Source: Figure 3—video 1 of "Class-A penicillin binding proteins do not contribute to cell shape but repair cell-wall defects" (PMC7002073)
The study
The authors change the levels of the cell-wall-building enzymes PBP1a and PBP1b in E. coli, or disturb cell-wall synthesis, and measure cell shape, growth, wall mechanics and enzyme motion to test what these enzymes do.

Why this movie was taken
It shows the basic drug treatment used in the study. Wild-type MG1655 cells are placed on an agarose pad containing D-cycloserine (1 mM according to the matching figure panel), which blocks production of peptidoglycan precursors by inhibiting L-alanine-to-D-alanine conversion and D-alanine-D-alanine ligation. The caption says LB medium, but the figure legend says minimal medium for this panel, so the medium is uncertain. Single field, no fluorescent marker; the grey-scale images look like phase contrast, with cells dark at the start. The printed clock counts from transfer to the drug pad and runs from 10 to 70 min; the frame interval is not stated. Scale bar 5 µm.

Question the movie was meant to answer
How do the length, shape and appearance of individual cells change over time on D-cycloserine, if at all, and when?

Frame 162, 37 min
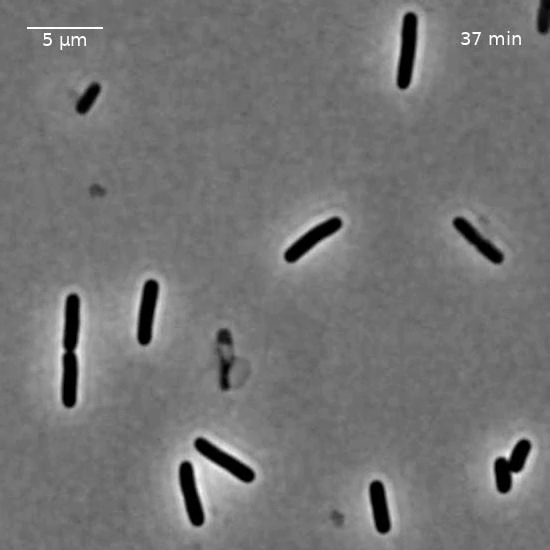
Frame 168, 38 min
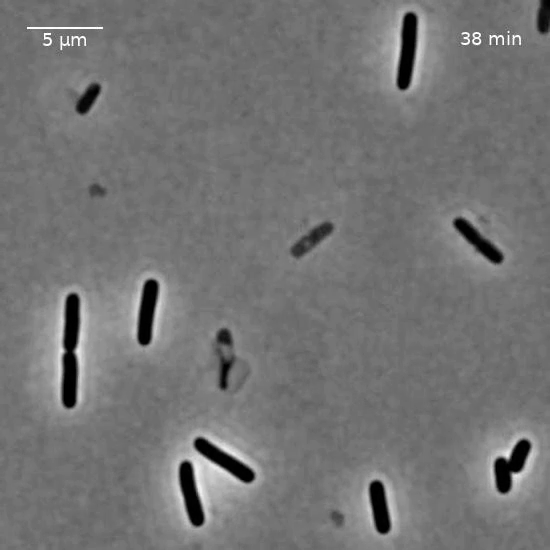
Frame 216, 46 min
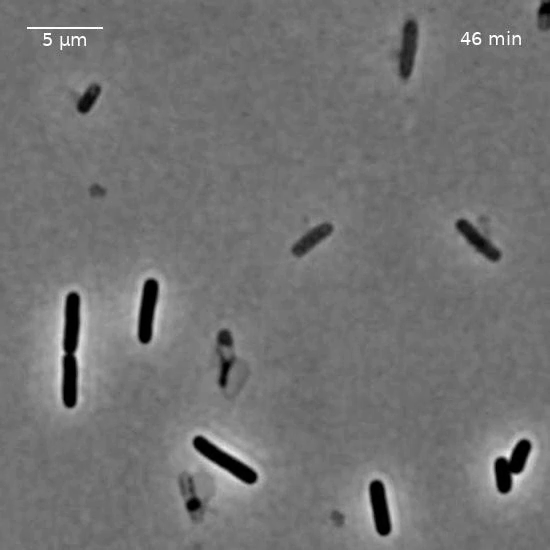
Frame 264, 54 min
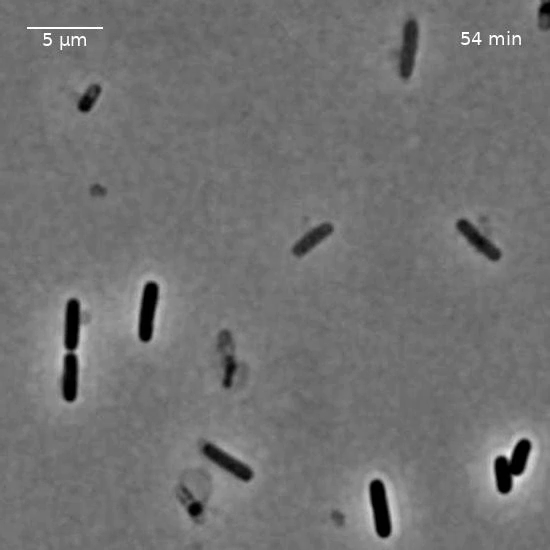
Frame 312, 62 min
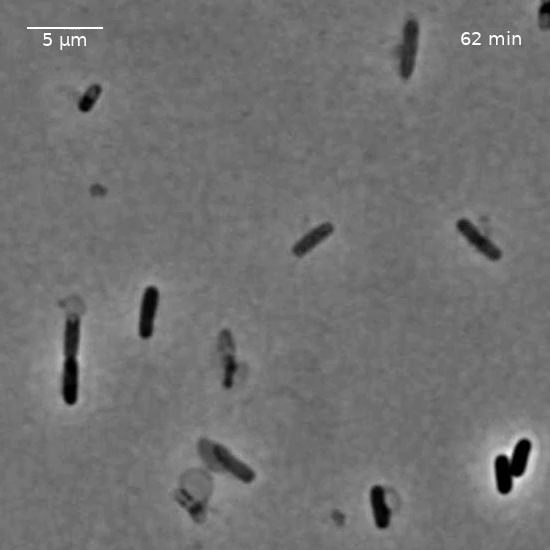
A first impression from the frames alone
Cell shortens before any bleb or sac appears, the reverse of bulge-then-lysis. Seen: these four rods shorten while still dark, and a visible bleb or sac follows one to several minutes later (isolated rod short at 40, vesicle at 42; aligned half shorter at 52, bleb at 53; lone rod short at 55, vesicle at 56; long rod short at 47, polar material about 52, clear sac by 58). Known: septal or beta-lactam lysis is often described as a bulge that later bursts. Inference: a small hole may first drop turgor and let the wall recoil, and the recoiling wall or residual osmotic pressure then squeezes membrane out. The waist-constricted cell does not follow this order, because its bleb appears at 35 min before the clear shortening, so two failure routes may coexist.

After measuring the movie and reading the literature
Dying bacteria shrink, but bleb order varies
When E. coli starved of wall precursors die they shorten abruptly, but of four cells said to shrink before any bleb only two do so at one image per minute, because the other two already show protruding material in their first short frame.

The test that would settle this finding, second-scale imaging with membrane and turgor markers, cannot be run here. Everything below is order at one image per minute.

Bacteria deprived of wall precursors by D-cycloserine keep elongating and then fail abruptly. The first reader proposed that four cells shorten while still dark and only later extrude a bleb.

The shortening is real in all four. The movie holds 61 images with negligible drift. The isolated rod falls from 5.10 to 4.33 µm, the long rod from 4.85 to 4.06 and the lone rod from 3.80 to 2.71, each in one interval; the upper aligned half loses about 0.4 µm. Usual steps are 0.02-0.05 µm.

The order holds in two of four. The isolated and lone rods already show lateral material in their first short frames, although only one of three measuring lanes flags each that early. The aligned half leads its nub by one frame and the long rod leads its polar material by about five. Across nine scored cells, three show protrusion with first shortening, two shorten first, two are ambiguous within one frame (first ghost, small cell), and two show no bleb. One of these shrinks slowly over ten minutes. So shrink-first is not a rule, and neither is simultaneous blebbing.

'Still dark' misleads. Interiors are at the display floor, so they can lose density and stay black. Halo, an independent sign of optical density, collapses with shortening in three of the four named cells; the aligned half is the exception. Most simply, those three had begun to lose contents when they shortened. Turgor loss and recoil are inferred, and a halo-masked or seconds-long bleb is not excluded.

In the one comparison movie, under another treatment, one half-cell bulges long before bursting and the other shortens as it fades; the claimed order does not appear cleanly.

The source paper plots the abrupt length loss as lysis (Figure 3A) and labels lysed cells 'shrunk' or 'bulged', without an order. Leak-driven shrinkage within about a minute is known with other antibiotics, beta-lactam bulging takes seconds, and leaking cells that stay dark are known from osmotic shock.

What is left as new is small: in this field, two of nine cells shorten before any visible bleb, perhaps four. Interest is low.

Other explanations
R1. A small hole first drops turgor, the wall recoils, and membrane is squeezed out later (the reader's view): about 0.2 as a route in some cells, excluded as a visible rule. For: aligned half, long rod, possibly first ghost and small cell. Against: isolated, lone and waist cells show material with the first shortening; large halo loss in the long rod at 47 shows contents had gone, so its later sac may be passive.
R2. Bleb first in every cell but too brief, faint, out of plane or halo-masked: about 0.15. For: 1-min frames, clipped display, waist cell, one half-cell of the comparison movie. Against: nothing beyond a pre-existing edge ripple in the aligned half at 52 at high contrast.
R3. Inner-membrane retraction (plasmolysis) instead of wall recoil: about 0.05, plausible in the lone rod (polar caps at 55, re-lengthening by 57). Against: no such caps noticed in the other named cells at first shortening.
R4. Drift, focus or compression: under 0.01. No drift; the one extra frame jump, within minute 51, was excluded.

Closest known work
Nearest: PMC7002073 (source, opened): same cells and drug; shrinkage plotted as lysis, shrinkage and bulging both named as signs of lysis.
PMC8055701 (opened passages): small membrane defects leak solute, turgor and volume fall and cells shorten over about 1 min with kanamycin or ciprofloxacin; ampicillin cells bulge and lyse. Same leak-and-shrink kind, other drugs.
PMC8372035 (opened passages): beta-lactam cells bulge in seconds, swell over minutes, then lyse. Same physics, opposite visible order.
PMC10350831 (opened passages): E. coli on 1 mM D-cycloserine grow until sudden lysis; no ordering in the passages read.
PMC3869158 (opened passages): after osmotic downshock 'leakers' lose GFP while phase dark; dark does not mean intact.
Left as new: only that, at 1-min sampling on D-cycloserine, a minority of cells shorten one to several minutes before a visible bleb, or without one.

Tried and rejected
Lateral-dip test: finds the obvious blebs in the waist, small, first-ghost, isolated and lone cells, but lanes disagree by 1-2 min in the isolated and lone cells, it is weak near neighbours and blind at poles; early calls there rest on images plus one lane each. Whole-pair length broke at the waist from 54 min and was replaced by an upper-half measure. The a check centreline length fails for the first ghost, so its onset comes from checks. A pre-shortening bulge on the aligned half was rejected because the same ripple is present at 45 min. Summed halo is contaminated by neighbours for the long and slow rods. An earlier draft said a bleb appears in the same frame in most cells; the count (3 of 9, or 3 of 7 that bleb) does not support that and it is withdrawn. Nine searches found no paper timing shrinkage against blebs on D-cycloserine.

